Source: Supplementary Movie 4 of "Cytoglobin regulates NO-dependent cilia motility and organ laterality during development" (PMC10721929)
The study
The authors use CRISPR/Cas9 to mutate cygb2, which encodes a heme globin, in zebrafish and ask whether it has a role in nitric oxide signalling, cilia and the left-right placement of organs.

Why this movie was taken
Kupffer's vesicle is the embryo's ciliated, fluid-filled left-right organizer. FITC-labelled 0.5 µm beads were injected into its lumen at the 8-10 somite stage so that their movement reports fluid flow. This embryo is a cygb2 801a mutant (4 bp frame-shift deletion), with no drug treatment stated; companion movies show wild type and drug-treated embryos. Single panel, live spinning-disc confocal, 25X water objective. Beads appear grey-white; the coloured marks are overlays for individual beads tracked by hand, not separate fluorophores. Acquisition was at 100 frames/s; this file has 11 frames, with a printed clock from 0 to 10 sec. The clock text is mirror-reversed, so the image may be flipped left to right, which would reverse any apparent direction of rotation. The white scale bar is unlabelled (the related figure panel uses 20 µm).

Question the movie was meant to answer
How do beads in the vesicle of a cygb2 mutant move over ten seconds, in what direction and how far?

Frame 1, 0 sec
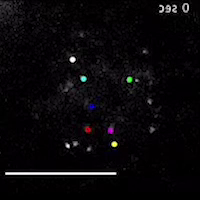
Kupffer's vesicle is a transient, fluid-filled sac near the tailbud, enclosed by epithelial cells that mostly bear a single motile cilium each. In wild-type embryos, tilted, rotating cilia drive a circulating flow, counterclockwise when viewed from the dorsal side and strongest anteriorly, where ciliated cells are most densely packed. The left side responds with calcium signals and loss of the Nodal antagonist dand5, allowing southpaw to switch on there and direct heart and gut placement.

This embryo carries a frame-shift in cygb2, whose heme globin could influence cilia through nitric oxide signalling. The experiment asks whether the mutant's cilia can still drive organized flow. Sustained circulation would carry beads along arcs around the lumen, whereas without flow they should mainly jitter by Brownian motion.

At clock zero, the lumen holds scattered beads: several tracked ones spread through its interior, and fainter untracked ones roughly ringing them, probably nearer the wall or slightly out of focus. They therefore sample both central and peripheral fluid. Neither the epithelium nor the cilia are labelled, so the lumen's boundary is only inferred. One frame cannot reveal flow, and the possible mirror flip means any rotational sense must be read cautiously.

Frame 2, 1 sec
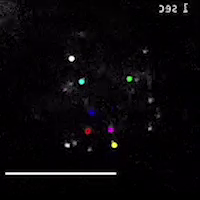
The fluid in this mutant vesicle shows no sign of strong circulation over the first second: the beads stay almost where they were. The two that move most, both interior beads, go roughly the same way, but the farther one covers only about a twentieth of the scale bar. Most others shift by a fraction of that in mixed directions, with neighbours often disagreeing, so there is no shared turning around the lumen.

The bar is unlabelled, but a companion movie of this study carries a 10 µm bar one fifth as long, so at the same magnification this one is about 50 µm rather than 20 µm. The largest step is then about 2.7 µm. Published wild-type flow averages about 10 µm per second at a similar stage (PMC5608511). Free diffusion of a 0.5 µm bead in water typically gives about 2 µm in a second, so thermal jitter, perhaps with weak local drift, is enough to explain it. The nearly still beads may be slowed by viscous fluid or touching the wall.

Weak flow could reflect too few, short or poorly beating cilia, but none are visible here. One interval cannot exclude slow, persistent drift.

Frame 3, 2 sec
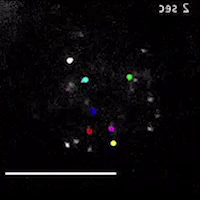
The fluid in this mutant vesicle still shows no strong circulation: after another second, beads have made only small steps without a clear shared path around the lumen. Several interior beads in the lower half lean in broadly the same direction, and a few higher ones could fit slow turning. However, two neighbouring beads on one side move in nearly opposite directions, and the one with the largest step in the interval moves against that turning. Several peripheral beads hardly move, so a shift of the whole embryo cannot account for the interior steps.

The largest step is roughly 3% of the bar, about 1.6 µm with a 50 µm bar. That is within thermal jitter for a bead this small, so weak, patchy currents are possible but not needed. The beads spread over about 0.8 by 1 bar length, or some 40 by 50 µm. That matches a typical vesicle of about 50 µm (PMC4980428) and supports the longer scale.

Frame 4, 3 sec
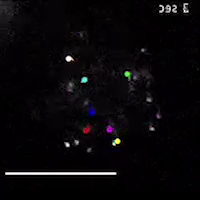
The fluid in this mutant vesicle still carries no bead along a clear arc, although the interior beads agree more than before. Six of the seven tracked ones lean toward the same side, while most peripheral beads shift less and do so in mixed directions, arguing against movement of the whole embryo. A weak interior drift is therefore possible, but so few small steps could also align by chance.

It does not look like coherent circulation, which should send beads in opposite directions on opposite sides of the lumen. The one opposing bead, the lowest, fits that pattern, but its close neighbour moves the other way. Its step is among the largest, about 3% of the bar, and the spot beside it is the start of its drawn track, not a second bead.

With a 50 µm bar, that is about 1.6 µm, less than the roughly 2 µm expected from free diffusion in water. Ciliary driving remains weak or absent at this timescale, though the cause is not visible.

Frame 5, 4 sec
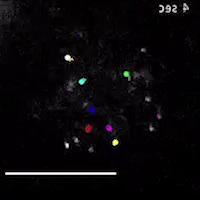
The fluid in this mutant vesicle still carries no bead along a circulating path, and reversals now make thermal jitter a better explanation for some of the larger steps. The lower bead that opposed the others at 3 sec now goes part of the way back, so that step was at least partly a brief excursion or imprecise hand marking, not steady return flow. Its interior neighbour on the far side of the lower group also reverses against the shared lean.

Most other tracked beads, high and low in the lumen, continue weakly toward the same side. Peripheral beads make small, mixed steps. This leaves room for slight interior drift, but turning should send opposite sides of the lumen in opposing directions.

The largest step is under 3% of the bar, about 1.2 µm if it is 50 µm, less than expected for free diffusion in water. That suggests thicker fluid or restraint near a surface. Ciliary driving looks weak, without showing which ciliary defect is responsible.

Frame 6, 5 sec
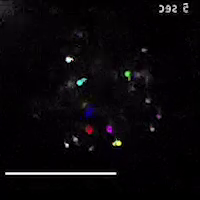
The interior fluid in this mutant vesicle loses most of the shared lean seen at 3 to 4 sec, which weakens the case for a steady drift. Two upper beads, one on each side of the lumen, turn back against that lean, and two lower ones step a little, also against it. Only an upper bead and the central one clearly keep going the same way.

The lowest tracked bead swings out again, beyond its 3 sec position, while its track still starts from the same point. This could be back-and-forth jitter or the beginning of a slow outward drift. Peripheral beads still make tiny, mixed steps.

The central bead makes the largest step, roughly 4% of the bar (2 µm if the bar is 50 µm), though its smeared marker makes this approximate. Even the persistent upper bead's track spans only about 2 to 3 µm, below the 4 to 5 µm that free diffusion in water would typically give over five seconds. Halfway through, slowed Brownian motion with little effective ciliary driving fits best, although a slow local current remains possible.

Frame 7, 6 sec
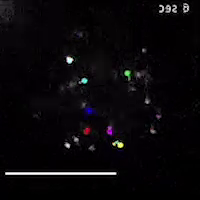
The fluid in this mutant vesicle now loses its best candidate for a steady local current: the upper interior bead with the longest track at 5 sec turns back along it. Its step is the interval's largest, about 4% of the bar or 1.9 µm if the bar is 50 µm. The faint spot behind it lies where its drawn track must pass, so it is no evidence of a second bead, although a misplaced hand mark cannot be excluded.

The lower beads spread apart rather than turning together: one heads one way, the lowest heads nearly the opposite way, and the bead between them shifts away from the centre. The central bead steps partly back. Most peripheral beads are nearly still.

The lowest bead has now moved outward for two intervals, to roughly 2.7 µm from where it started. That is a drift rather than alternation between two spots, but a random walk can also produce such a run. Slowed thermal motion still fits best, with ciliary driving too weak to organize strong flow.

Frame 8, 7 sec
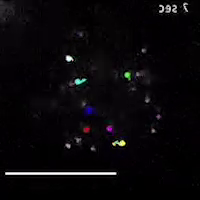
The fluid in this mutant vesicle still shows no strong circulation, but the 6 sec reversal of the upper interior bead now looks less certain. That bead jumps back past its 5 sec position, by about 5% of the bar (2.7 µm if the bar is 50 µm), one of the two largest steps so far. Either it swung back and forth, or its marker was misplaced at 6 sec, so a slow local current there remains possible. Its whole path spans only about 3 µm after seven seconds, against roughly 5 µm expected from free diffusion in water.

The three lower tracked beads step the same way, toward the middle of the vesicle, while the upper bead on the other side moves back toward them. Turning fluid would carry them around the lumen instead. Two untracked beads below the group do shift together along the rim, by nearly 1 µm. The central bead and most other peripheral ones move little. Slowed thermal motion, perhaps with weak local drift, still fits best, and ciliary driving remains too feeble to organize strong flow.

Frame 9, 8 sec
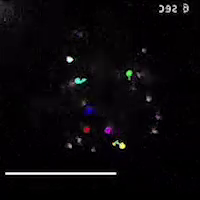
The fluid in this mutant vesicle still drives no circulation strong enough to see in one second, and the inward lean shared by four beads at 7 sec does not last. Two of the three lower beads now step away from the middle and the third stays put. The upper bead that had been approaching them also turns back. Each of these steps is about 2% of the bar (1 µm if the bar is 50 µm). Such quick loss of agreement fits thermal jitter or marking error better than a current.

On that upper bead's side, one peripheral bead steps nearly as far in a similar direction. A weak local current could link the two, but other peripheral beads there do not share it, so chance remains likely.

The opposite upper bead stays near where it landed at 7 sec, so its 6 sec reversal was brief or mismarked. The central bead is still. Eight seconds in, slowed thermal motion remains the best explanation, consistent with cilia that generate little net flow.

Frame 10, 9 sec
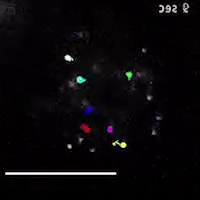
The fluid in this mutant vesicle still moves no bead along a visible arc, and both upper beads on opposite sides of the lumen reverse again. The one that had turned away at 8 sec drops partly back, which weakens the local current I suggested there, and the opposite one retreats about 2% of the bar along its own track.

Lower down, neighbours part rather than travel together. The bead nearest the central one makes the largest step, roughly 3-4% of the bar (up to 2 µm if the bar is 50 µm), though its smeared marker makes this approximate. The untracked bead just below it and the next tracked bead along both move the opposite way. The lowest bead edges outward again, to some 4 µm from its starting point, against about 6 µm expected from nine seconds of free diffusion in water.

The central bead is still. Slowed thermal motion fits best at this timescale, with ciliary driving probably too weak or disordered to organize strong flow.

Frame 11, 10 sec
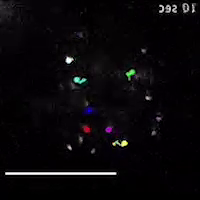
The fluid in this mutant vesicle completes ten seconds without carrying any bead far around the lumen. The two upper beads reverse again and separate, each moving outward toward its own side. The larger step is up to 4% of the bar (about 2 µm if the bar is 50 µm). Lower beads make smaller, mixed steps, and the central bead and most peripheral ones barely move.

The lowest bead ends nearly a tenth of the bar from its start, about 4.4 µm and only about a tenth of the width sampled by the beads. Free diffusion in water would typically give some 6 µm, and most beads end only about 2 µm away, so their motion is slowed.

One pattern emerges only over the full ten seconds: 12 of 16 beads end shifted in the same turning sense, by about 0.9 µm on average. Chance would rarely give that much agreement, so a residual current near 0.1 µm per second is plausible beneath the jitter, far below published wild-type flow of about 10 µm per second (PMC5608511). This is consistent with ineffective but perhaps not silent cilia. Such weak flow would probably deprive the left side of its usual cue, but this single embryo shows neither the ciliary defect nor organ placement.

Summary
In wild-type zebrafish, cilia in Kupffer's vesicle drive a circulating flow whose asymmetry leads to dand5 loss and southpaw expression on the left, guiding organ placement. In this cygb2 mutant, beads reveal no strong circulation over ten seconds. From 0 to 2 sec they make small steps with little agreement. Interior beads lean together at 3–4 sec, but this largely breaks down at 5 sec. Upper beads then reverse repeatedly from 6 to 10 sec, although the 6 sec reversal may be a marking error, while the lowest tracked bead gradually moves outward.

Comparing the first and last frames adds what one-second steps hide. Several peripheral beads that looked nearly still drift by 3–6% of the bar, and most beads shift in one turning sense, by about 0.9 µm on average. Slowed thermal motion, plus error in hand marking, explains most single steps, with a probable faint current beneath. The cilia probably produce little organized flow, but they and later organ placement are not visible.

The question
The movie answers largely. Tracked beads end about 1–9% of the bar from their starts. A companion movie's labelled 10 µm bar puts this bar near 50 µm at the same magnification, so that is 0.5–4.4 µm, without completing visible arcs. The 0 and 10 sec frames show this best, with 3, 5 and 8 sec showing inconsistent paths. In the study's wild-type movie, with the same bar length, beads sweep along arcs and end up to about 16 µm away in ten seconds. Single steps here are mixed in direction, but net displacements lean counterclockwise as displayed for 12 of 16 beads (5 of 7 tracked). That is also the displayed sense of the wild-type and nitric oxide donor-treated mutant movies, whose text is likewise mirrored; undoing the mirror would make all three clockwise. Strong flow is absent in the sampled plane, and any circulation is near 0.1 µm per second. One mutant embryo cannot show that cygb2 loss is the cause; that needs counts across embryos.

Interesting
1. The weak turning bias could mean that some cilia still drive slow flow. Confidence is moderate to low: random directions would give a bias this large only about 2% of the time, but this is one embryo and neighbouring beads are not independent. Track all beads for minutes in many embryos of known orientation, then repeat after stopping cilia.

2. Three neighbouring untracked beads below the interior group move the same way between 5 and 8 sec, as does the lowest tracked bead, while two tracked beads just above move slightly oppositely. That argues against whole-embryo movement and could reflect a local current along the rim near a few beating cilia. Confidence is low to moderate. Image labelled cilia and beads together at several depths.

3. Typical displacement after eight to ten seconds is about 2 µm, below the roughly 6 µm expected for free diffusion in water. Untracked beads spread steadily with time, at about a tenth of the rate expected in water. Luminal fluid may be viscous, or beads may touch cilia or the wall. Confidence is moderate for slowing and low for its cause. Confirm the scale and compare diffusion of different bead sizes, with cilia stopped, in mutants and wild type.

